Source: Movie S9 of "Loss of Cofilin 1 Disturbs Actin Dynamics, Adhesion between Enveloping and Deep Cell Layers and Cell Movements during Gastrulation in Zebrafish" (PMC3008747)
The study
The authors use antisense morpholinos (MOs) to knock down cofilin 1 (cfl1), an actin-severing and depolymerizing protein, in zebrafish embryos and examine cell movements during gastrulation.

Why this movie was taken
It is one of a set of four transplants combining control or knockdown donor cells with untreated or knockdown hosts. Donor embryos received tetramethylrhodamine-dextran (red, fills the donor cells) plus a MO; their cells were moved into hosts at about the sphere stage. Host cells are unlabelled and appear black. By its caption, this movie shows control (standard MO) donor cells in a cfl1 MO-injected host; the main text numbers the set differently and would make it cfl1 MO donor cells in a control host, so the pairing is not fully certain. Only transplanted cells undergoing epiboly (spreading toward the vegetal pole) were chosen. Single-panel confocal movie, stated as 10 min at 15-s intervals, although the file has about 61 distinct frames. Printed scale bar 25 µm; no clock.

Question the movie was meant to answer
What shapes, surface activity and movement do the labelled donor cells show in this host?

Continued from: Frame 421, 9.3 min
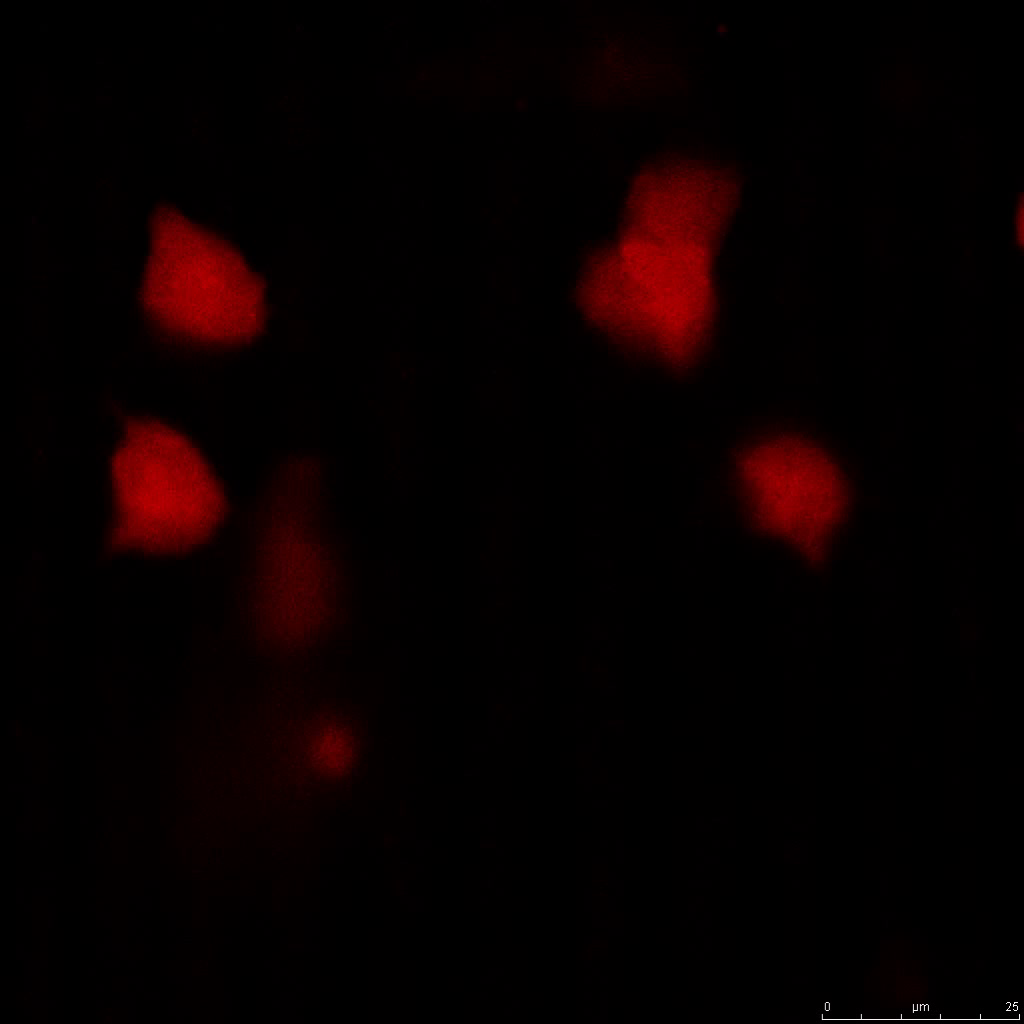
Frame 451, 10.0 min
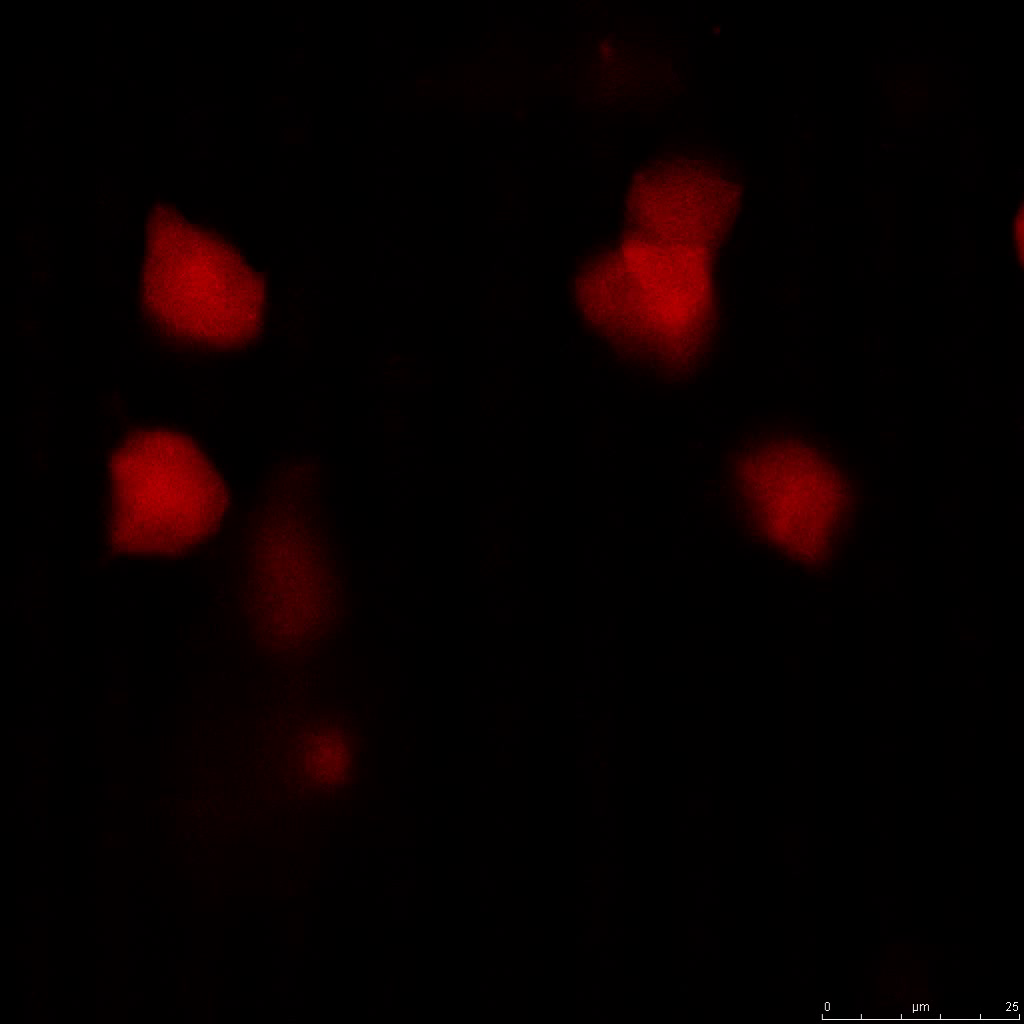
The rounded donor gives up the newer of its two corners and keeps the older one. By 9.7 min its upper corner has sunk into a smooth shoulder, leaving a faint wisp beyond, while the lower corner still ends in a fine tip. Probably the newer contact yielded to cortical tension, or its supporting actin disassembled.

The lower polygonal donor feeds cytoplasm into its tail, which broadens from about 4.5 to 7 µm near the tip and becomes a wedge. Tip and rear edge both advance only about 0.5 µm while the bright sphere drifts about 1 µm in a similar direction, so this interval alone does not show the tail guiding the cell forward; the cell is also dimming as it leaves the optical section.

Sharper, straight borders between dimmer and brighter parts of the angular donor favour two overlapping cells: the shared wedge is brighter than either cell alone.

Over ten minutes these donors mostly build and withdraw pointed, contact-linked processes, with one convincing bleb candidate and slow, uneven travel of under 1 µm/min. Edge behaviour alone leaves the donor–host pairing unresolved.

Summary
Deep cells in a zebrafish gastrula move by holding neighbours through adhesions while cortical actin and myosin reshape their edges. Here the dextran-filled donors begin polygonal, with one elongated (0.0 min). The rounded donor extends a thin process from about 1.0 min, broadens its base (2.7 min), withdraws that base to a strand 5–6 µm long (4.0 min), swells a lobe about 4 µm high within one image step, 10–15 s (4.3 min), then repeatedly raises and loses corners while the strand stays at one flank, dimming and brightening. By 9.3 min two corners seem to stretch it, and by 10.0 min one has subsided. The lower polygonal donor becomes teardrop-shaped (5.3 min), grows a narrow tail (8.0 min) and broadens it into a wedge (10.0 min).

Travel is slow but adds up. Between 0.0 and 10.0 min the lower polygonal donor shifts about 9 µm, mostly before 5.3 min, the rounded donor 5–6 µm and the elongated cell about 4 µm. The donor above the rounded one shifts only 2–3 µm. Tissue flow probably contributes, but the donors do not move as one sheet.

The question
Mostly answered for shape and surface; partly for movement. The donors are polygonal or tapered, with transient corners, strands and tails. Large round blebs are rare: the rounded donor's 4.3 min lobe is the only good candidate, while shallow lobes on the donor above (2.7 min) are ambiguous. Movement is modest and uneven, 0.3–0.9 µm/min. The bright sphere also shifts about 6 µm in a similar direction, so active migration cannot be separated from flow.

Against the companion transplants, these donors resemble control cells in an untreated host (Movie S7), which are also polygonal or teardrop-shaped and shift about 5–7 µm in 10 min. Cell edges move about 0.3 µm per 30 s in both, but about 0.8 µm in Movie S10, where spherical blebs are obvious, and about 1.4 µm in Movie S8, where rounded cells swell broad lobes. These rates include cell travel and focus changes. So depleting cofilin in one partner was not enough to cause the blebbing behaviour here. If the captions are right, calm behaviour follows control donors and blebbing follows cofilin-depleted donors, pointing to a need for cofilin within the moving cell. If the text's numbering also swaps S8 with S9, the same movies would put the cause in the host. The comparison therefore makes the pairing decisive but does not settle it.

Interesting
First, the rounded donor's process stays at one flank for about nine minutes while the body remodels around it, and its tip shifts about 4 µm with the body between 2.7 and 10.0 min. It may hold a neighbour that is itself moving. Confidence is moderate, because the link becomes very faint around 7.7 min; membrane and E-cadherin labels in z-stacks, plus laser cutting to look for recoil, would test this.

Second, a dim cell behind the angular donor doubles in brightness and overlaps it with sharp borders by 8.0–10.0 min, while the elongated cell and sphere dim by about half or more. This could be intercalation between layers, which in early zebrafish epiboly runs in both radial directions (PMC3744077). Overlap is fairly likely, intercalation uncertain; tissue tilt or focus drift could do the same. Three-dimensional tracking with host nuclei labelled would distinguish them.

Third, the lower polygonal donor's tail forms before cytoplasm fills it: from about 7.7 to 10.0 min the tip hardly moves while the rear edge closes up by about 1 µm, which might mean that an anchored process guides the body. Confidence is low given shared flow and the cell dimming as it leaves focus. Actin and myosin reporters, with motion measured relative to labelled neighbours, would test it.

